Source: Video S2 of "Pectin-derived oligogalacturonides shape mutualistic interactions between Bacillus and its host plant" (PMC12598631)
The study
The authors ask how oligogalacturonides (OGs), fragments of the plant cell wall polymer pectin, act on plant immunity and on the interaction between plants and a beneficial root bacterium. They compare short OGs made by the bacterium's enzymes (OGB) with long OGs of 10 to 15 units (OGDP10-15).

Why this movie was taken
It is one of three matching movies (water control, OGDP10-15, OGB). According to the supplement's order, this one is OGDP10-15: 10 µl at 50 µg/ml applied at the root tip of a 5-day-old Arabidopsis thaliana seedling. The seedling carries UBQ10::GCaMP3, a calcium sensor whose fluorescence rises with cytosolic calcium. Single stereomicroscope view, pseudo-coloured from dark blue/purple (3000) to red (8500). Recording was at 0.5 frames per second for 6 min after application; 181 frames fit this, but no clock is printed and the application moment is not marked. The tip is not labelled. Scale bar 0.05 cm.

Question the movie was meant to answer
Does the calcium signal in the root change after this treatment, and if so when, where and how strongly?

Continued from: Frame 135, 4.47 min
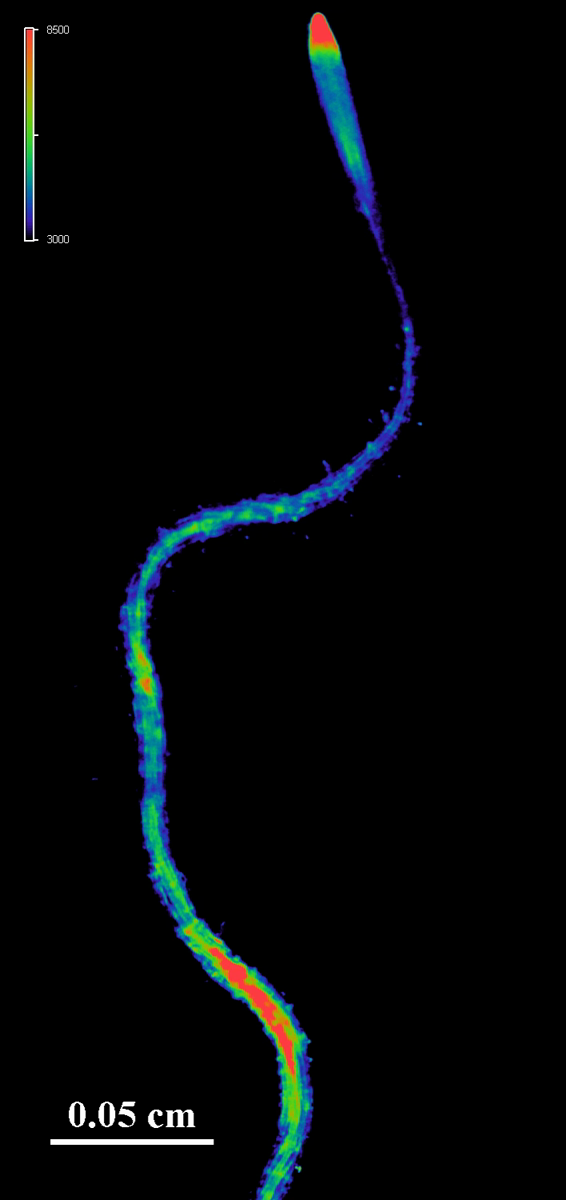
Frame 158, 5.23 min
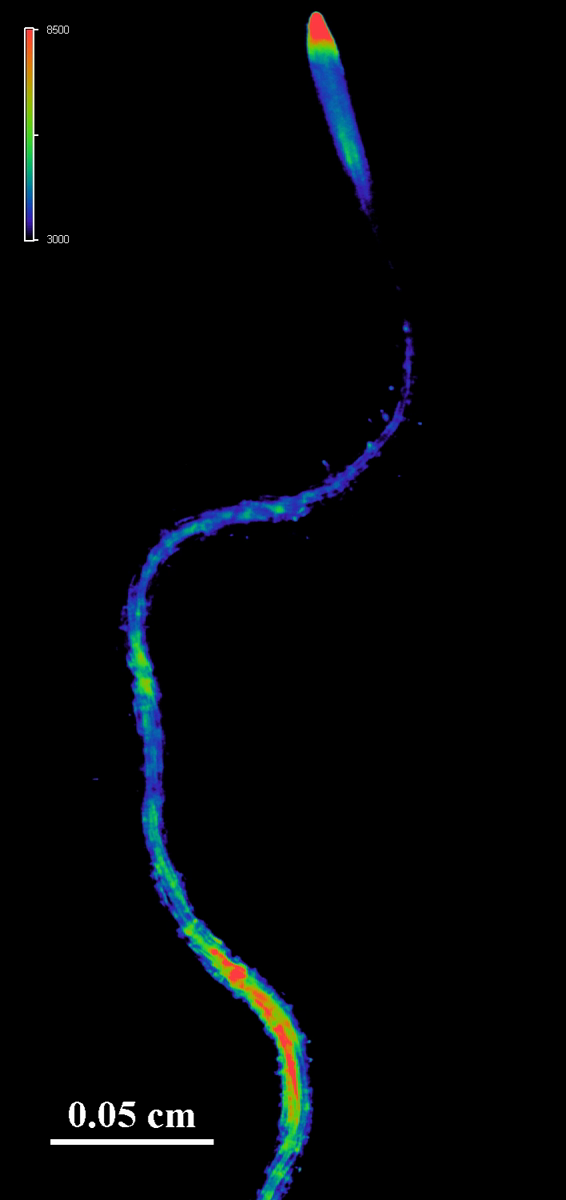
Calcium clearance has now reached the older patch, the last strongly loaded part of the root. Its saturated GCaMP3 signal holds until about 4.9 min, then thins and breaks up, leaving a compact spot and a narrow axial strip by 5.23 min. Influx there has probably subsided, letting pumps dominate. The strip's shootward end still gains about 0.05 mm, and cells just beyond it keep brightening, so the patch peaks later on that side. The persistent spot was a brighter node from the start, so it could be sensor-rich or cytoplasm-rich cells, perhaps a lateral root primordium, though that is a guess.

Tipward, the older elongation zone drops below the display floor over roughly 0.3 mm, lower than at the start. Outer files of the root-hair zone fade before the axis, and the first bend keeps dimming behind the pulse that crossed it. Recovery therefore broadly follows the order of activation. Bleaching or a slow settling of the whole root may add to this: in the water root, mature tissue that showed no clear response also loses roughly 10 to 20% of its signal by about 5 min. That is too little to explain the much larger falls here.

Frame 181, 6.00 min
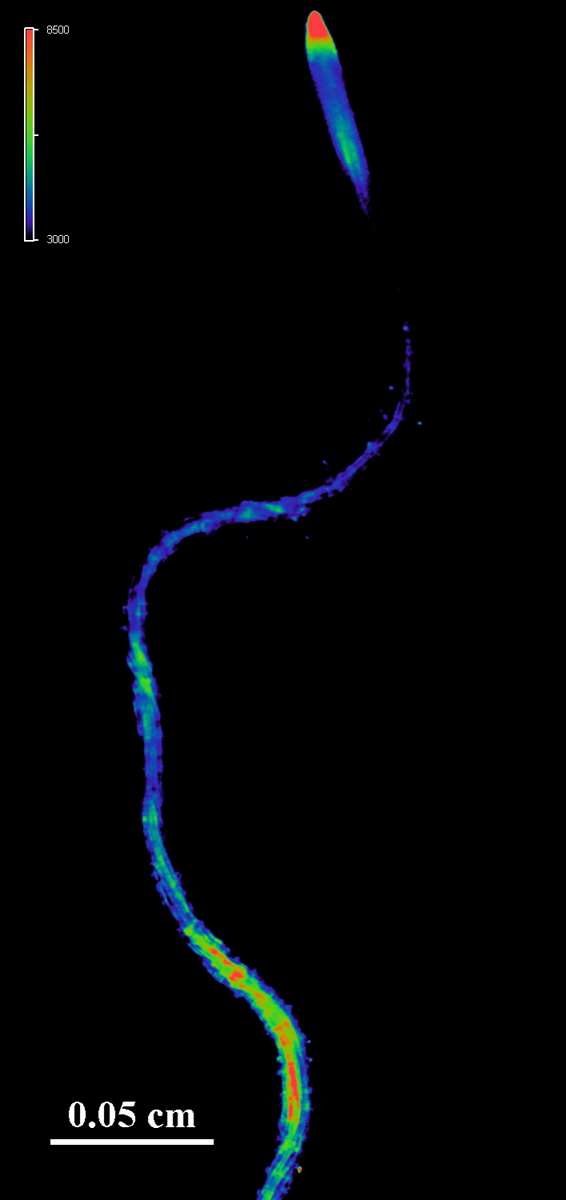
Most of the root is finishing its recovery, while its oldest visible part is still loading. Along the first bend, GCaMP3 declines slowly: outer cell files slip below the display floor while the axis and a few oblique cells stay brighter, either from slow clearance or more sensor. The young elongation zone and the band behind the tip hardly change and are back near their first-frame level, so pumps there have probably restored low calcium. The older elongation zone stays below the floor, under where it began, which suggests that the first frame was already raised, or that bleaching or tilt lowered the signal.

The older patch is still elevated at the end. Its compact spot shrinks and its axial strip retreats tipward but gains a few hundredths of a millimetre shootward, at about 1 µm/s or less. Cells about 4 mm from the tip, which rose late, are at their highest in the last frame, so the response is not over there.

In this seedling, calcium rose within seconds in the elongation zone, rose again more widely from about 0.5 min, then reached mature root before recovering largely in that order. The water root also shows both early rises, so neither can be assigned to OGs. The saturated apex remains uninformative.

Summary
Root cells keep cytosolic calcium low by pumping it out. Opened channels let it in quickly, and GCaMP3 reports the balance. Here elongation-zone cells loaded calcium within about 2 s, by 0.07 min, and the rise spread to neighbours before partly fading. From about 0.5 min a second, broader rise filled the region behind the tip (0.6–0.8 min) and recruited older root-hair and mature cells. Its onset ran shootward at roughly 30–50 µm/s. The peak followed more slowly, at about 12 µm/s, weakening as it went: it left the root-hair zone near 0.9 min, passed the first bend and reached about 3 mm from the tip by 3.3 min. Older root about 3.6 mm from the tip formed a separate patch that lengthened until about 4.5 min and was still elevated at 6 min, when cells near 4 mm were at their highest. Recovery broadly followed the order of activation: pumps probably overtook influx first behind the tip, then shootward. The apex exceeded the scale throughout.

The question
Yes, calcium changes after treatment, but much of the early change is not specific to OGs. The elongation zone saturates by 0.07 min, the second rise builds from 0.53 min, the tip region and first bend are high at 1.50 min, the older patch dominates at 3.80 min, and most root has recovered by 6.00 min. The water root shows the same 2 s rise, a second rise in its elongation zone at a similar time, and a shootward pulse of similar speed. That pulse came more than a minute later and faded near 2 mm from the tip, whereas here the signal reached mature root throughout the field. The OGB root also responded beyond 2.5 mm, earlier than 2 min. Shootward reach and timing are therefore the best candidates for an OG effect, but with one seedling per treatment this is only suggestive. Peak strength cannot be compared, because signals exceed the display ceiling, and true latency is unknown because application is unmarked.

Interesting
The young root responds twice, about 30 s apart, and does so in water too. In other work, adding liquid gives root tips a single rapid touch transient (PMC7570281), so the second phase may be a further reaction to wetting. I am confident of two rises, but unsure of their causes. OG added without disturbance, and mutants lacking mechanosensitive channels, would help; WAK mutants would not, since those kinases proved dispensable for OG signalling (PMC11684076).

Onset and peak travel at different speeds. Salt and osmotic signals in GCaMP3 roots have been measured at 4–14 µm/s (PMC9871814), close to the peak here. A fast trigger followed by slower loading in older cells would fit, but this is a guess. Replicates with unsaturated imaging would test it.

The older patch starts slightly before the neighbouring tipward stretch and grows in both directions. It may be a local response to a fast vascular or hydraulic signal, or to liquid on the surface. Its early start is fairly well supported; its trigger is a guess. Tracer dye in the drop and a barrier across the root surface would test this.

The older elongation zone ends below its first-frame level in all three movies. An already raised starting signal, bleaching or pumps overshooting could explain it, but not OGs alone. A ratiometric sensor, with a true pre-application baseline, would decide.

